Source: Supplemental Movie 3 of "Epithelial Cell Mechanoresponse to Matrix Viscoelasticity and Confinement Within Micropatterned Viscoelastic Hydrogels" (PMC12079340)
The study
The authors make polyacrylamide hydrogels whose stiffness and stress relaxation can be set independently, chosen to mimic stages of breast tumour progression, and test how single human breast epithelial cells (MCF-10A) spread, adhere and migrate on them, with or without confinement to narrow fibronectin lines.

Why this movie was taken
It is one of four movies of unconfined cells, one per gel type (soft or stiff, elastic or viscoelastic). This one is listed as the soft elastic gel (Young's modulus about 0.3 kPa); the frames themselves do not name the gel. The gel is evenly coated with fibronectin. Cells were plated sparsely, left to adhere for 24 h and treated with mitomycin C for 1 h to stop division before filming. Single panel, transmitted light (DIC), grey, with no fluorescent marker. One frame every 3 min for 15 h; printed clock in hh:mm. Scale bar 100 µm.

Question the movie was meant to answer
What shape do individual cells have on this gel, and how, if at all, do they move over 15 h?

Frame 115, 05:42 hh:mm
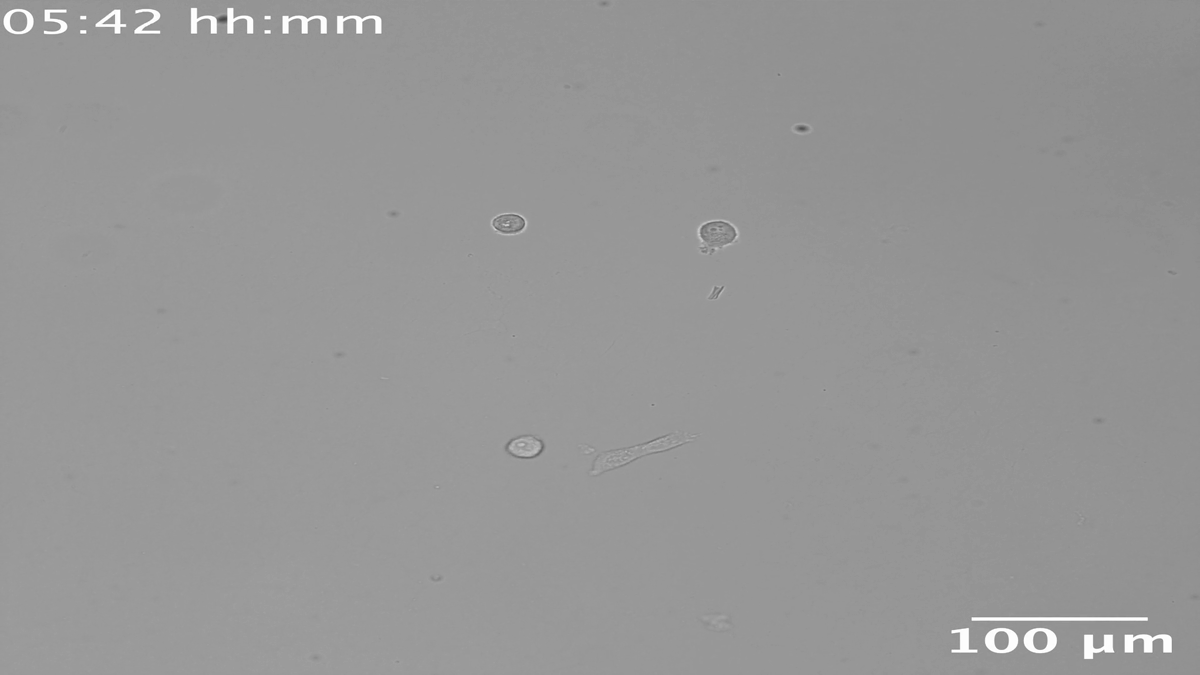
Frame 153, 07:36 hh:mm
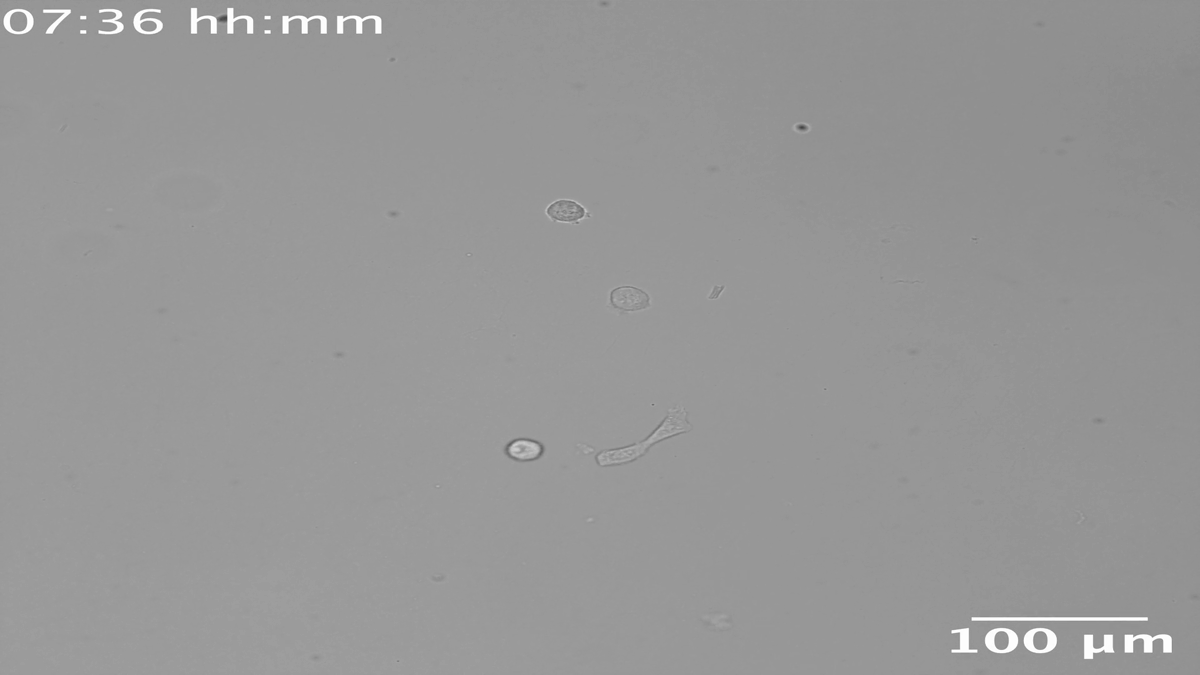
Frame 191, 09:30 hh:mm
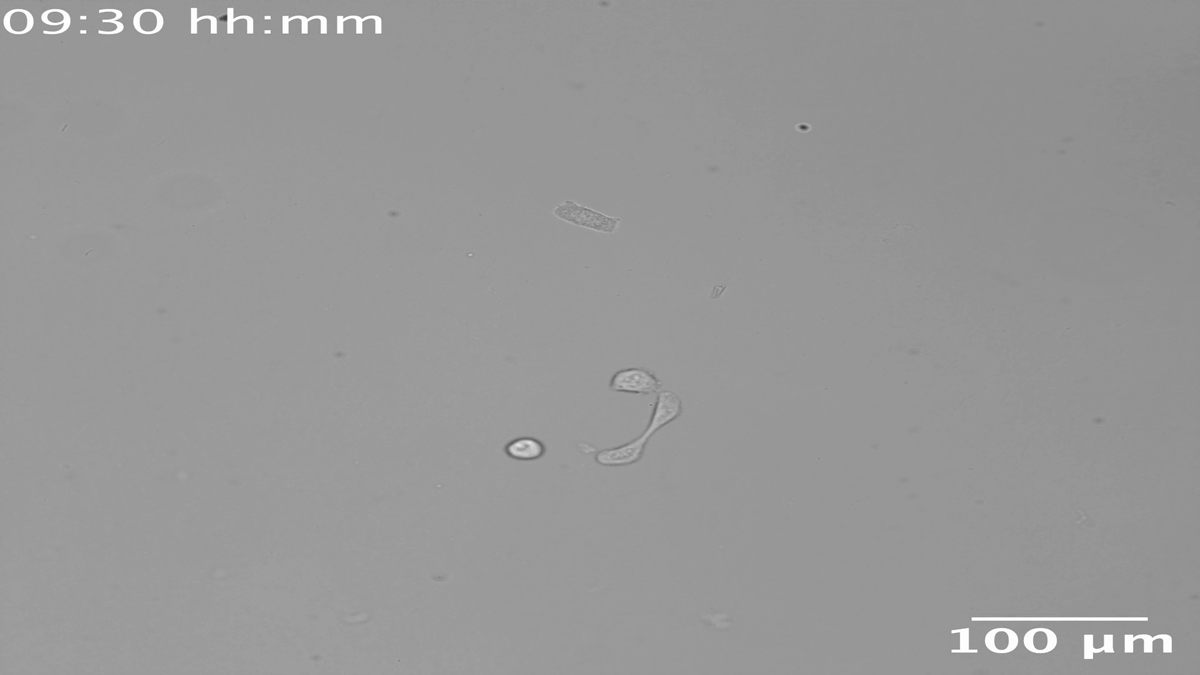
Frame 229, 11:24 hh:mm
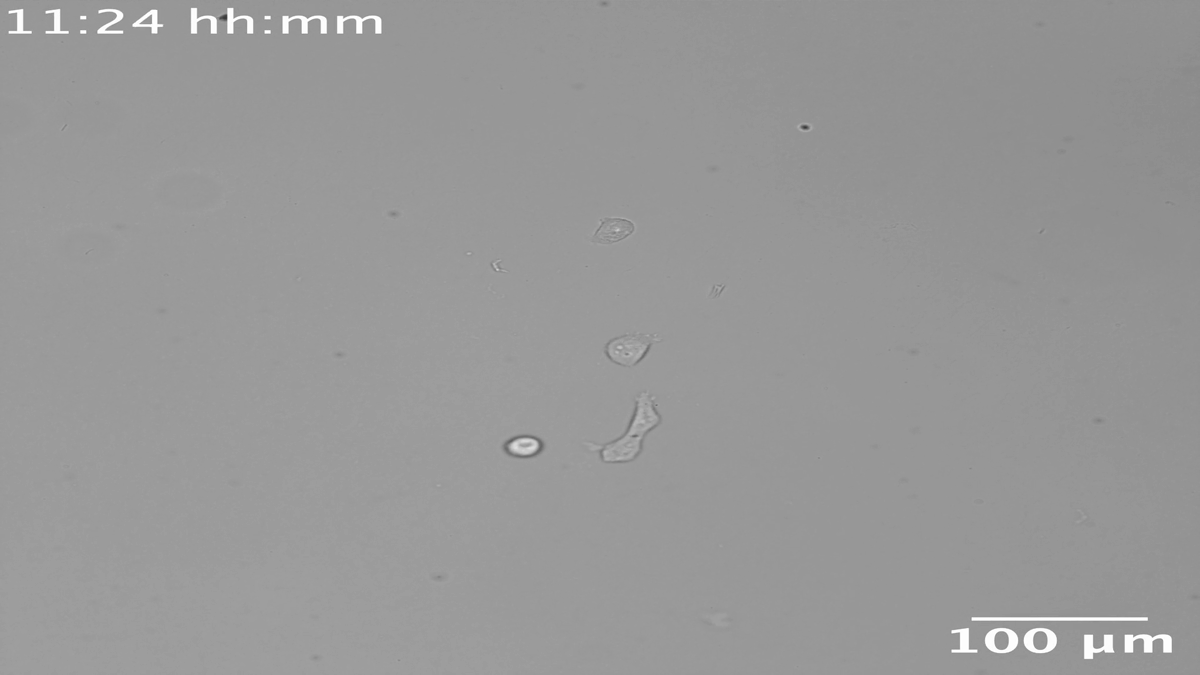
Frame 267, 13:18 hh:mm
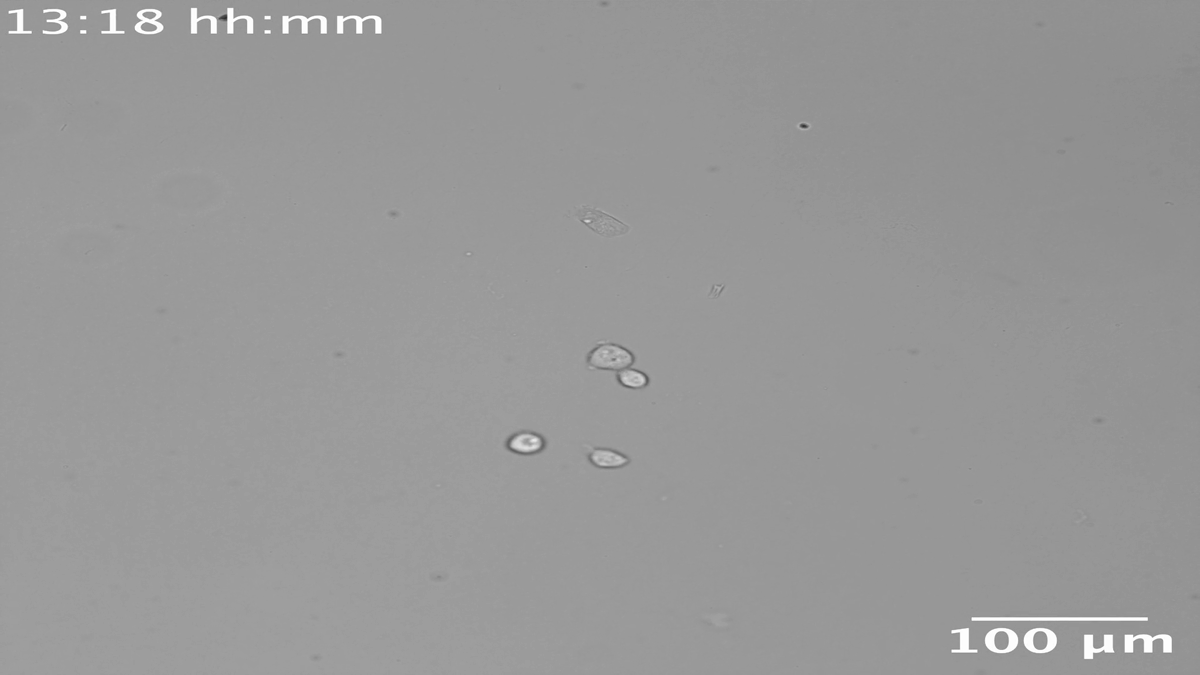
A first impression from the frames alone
The daughters stay joined for nearly nine hours after a division under mitomycin C, then recoil within one 3 min interval. Seen: the cell cleaves at 04:12 and the pair keeps a continuous neck that thins (07:36-09:51), shortens and thickens (by 10:42), then lengthens again. Between 12:57 and 13:00 a gap of about 50 µm opens, while the visiting cell holding the right daughter hardly shifts. Inference: the link stored tension and the visitor's own anchorage took the load. A persistent midbody or chromatin bridge, or a re-formed cell-cell junction, would look alike here. Drug-induced DNA damage could delay abscission. The thickening of the neck favours a broad junction at that time, but does not prove it.

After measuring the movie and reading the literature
Sister cells stay attached, then snap apart
In one division filmed on a very soft gel, despite a division-blocking drug, the two daughter cells stayed visibly linked for almost nine hours and then sprang more than 50 µm apart between two frames 3 min apart; what the link was made of cannot be told from this unlabelled movie.

What cannot be settled comes first. There is no label for midbody, junction or DNA and no untreated control, so neither the nature of the link nor any drug effect can be tested here. The claim rests on one division.

In this movie a rounded cell divides at 04:12 although the cells had been treated with mitomycin C (Methods). A cell already past DNA replication could still divide, so this is unsurprising (inference).

The daughters spread and draw apart but look linked in the roughly 80 of 176 frames inspected. The neck, measured after correcting the stretched picture, narrows to 2.7 µm at f175, rethickens, narrows to 2.1 µm at f200, then broadens to 13.2 µm at f216. Around f202-204 it is a thread that segmentation loses but the eye can follow; a brief break and rejoining is not excluded. The right daughter then elongates and touches a visiting cell. At f260 the neck is about 8.5 µm wide including halo; at f261 the daughters are 50.6 µm apart and rounded, settling near 59 µm. Background shift was zero and brightness unchanged. The snap is real. Retraction of both cells at once implies tension. The visitor moved only 2.9 µm, but its role as anchor is untested.

What was the link? It broadens, carries a transverse boundary early (f104) and late (about f243-254), and breaks while thick. A visiting cell, not a sister within the film, made a contact that also drew into a neck and parted. I therefore lean to an adhesive contact between sisters, about 50%. Against this, the visitor's contact opened gradually (12 to 34 µm over four frames), whereas the thin sister link in S4 recoiled more like this one (4, 32, 47 µm), and a dark spot at f228-238 could be a midbody. A delayed bridge torn by traction keeps about 35%.

Across movies, late snapping follows 2 of 2 followed divisions, but the long duration only 1 of 2: on the soft viscoelastic gel the link lasted about 2.2 h. A pair of unknown ancestry on soft elastic lines parted after at least 4 h. Three further movies were only sampled.

The source paper does not describe this in the passages and in Figures 2-4. The nearest work shows traction rupture of sister links in fibroblasts, slow on 0.5 kPa fibronectin; soft gels also impair late cytokinesis. What remains new is one unlabelled breast epithelial example, so interest is low.

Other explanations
(a) Delayed abscission with a persistent bridge on a soft, weakly adhesive gel, finally torn by traction: about 35%. For: published in fibroblasts (PMC5823655); dark spot; thread stage; one-frame recoil closer to the S4 sister link than to the non-sister contact. Against: broadening to 13 µm, transverse boundary, broad neck at rupture, and parting after 2.2 h on the soft viscoelastic gel (1 division).
(b) Mitomycin damage leaving a chromatin bridge: about 8%. For: 5 µg/mL for 1 h; chromatin in the bridge delays abscission (abstracts). Against: the nuclei look separate, and one treated division in S4 parted at 2.2 h. There is no DNA channel and no untreated control, so this is untested rather than refuted.
(c) Furrow regression into a partly fused pair: about 4%. For: the pair looks nearly continuous around f112. Against: two cell bodies with separate nuclei and a boundary before and after.
(d) Artefact (dropped frames, stage jump, disturbance): under 3%. Against: zero background shift, unchanged brightness, no repeated frames, left round cell moves about 1 µm.

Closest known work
Nearest: PMC5823655 (opened at passages): human fibroblasts held in suspension during cytokinesis and re-plated on fibronectin; traction ruptures the bridge; 40% completed abscission within 9 h on 0.5 kPa against >95% on 64 kPa; normal adherent cells take 2-3 h. Same: soft fibronectin matrix, hours-long link, mechanical rupture. Differs: fibroblasts, suspension step, no mitomycin, no third cell, markers used. Left as new: one unlabelled MCF-10A example with a broad neck and a third cell attached.
PMC4571092 (opened at passages): dermal fibroblasts on about 1.6 kPa fibronectin acrylamide gels form the bridge but many fail abscission and become binucleate, cell-type specific. Differs: regression, not late separation.
PMC9730121 (review, opened at passages): bridges bear nN tension and recoil when cut by laser; in HeLa, tension delays abscission; traction rupture discussed.
PMC2893098 (opened at passages): MCF-10A films of 4-6 h include 11 cells that completed abscission. I found no mean duration, and counting completed cells favours fast ones, so it shows only that many finish sooner than nine hours.
PMC8699595, PMC4855533 (abstracts only): chromatin in the bridge delays abscission.

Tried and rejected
Automatic detection of the dark spot in the neck failed (a check returned fixed positions and missed a spot visible by eye), so it is not used as a measurement. Stage jump, repeated frames and illumination change were tested and rejected. Segmentation as proof of continuity was rejected, since it split the pair at f175 and f200-204 depending on threshold. S1 f40-90 was checked as a possible division: two separate cells meeting. A general delay by the drug is not supported by the one other treated division (2.2 h), but without untreated cells it is untested.

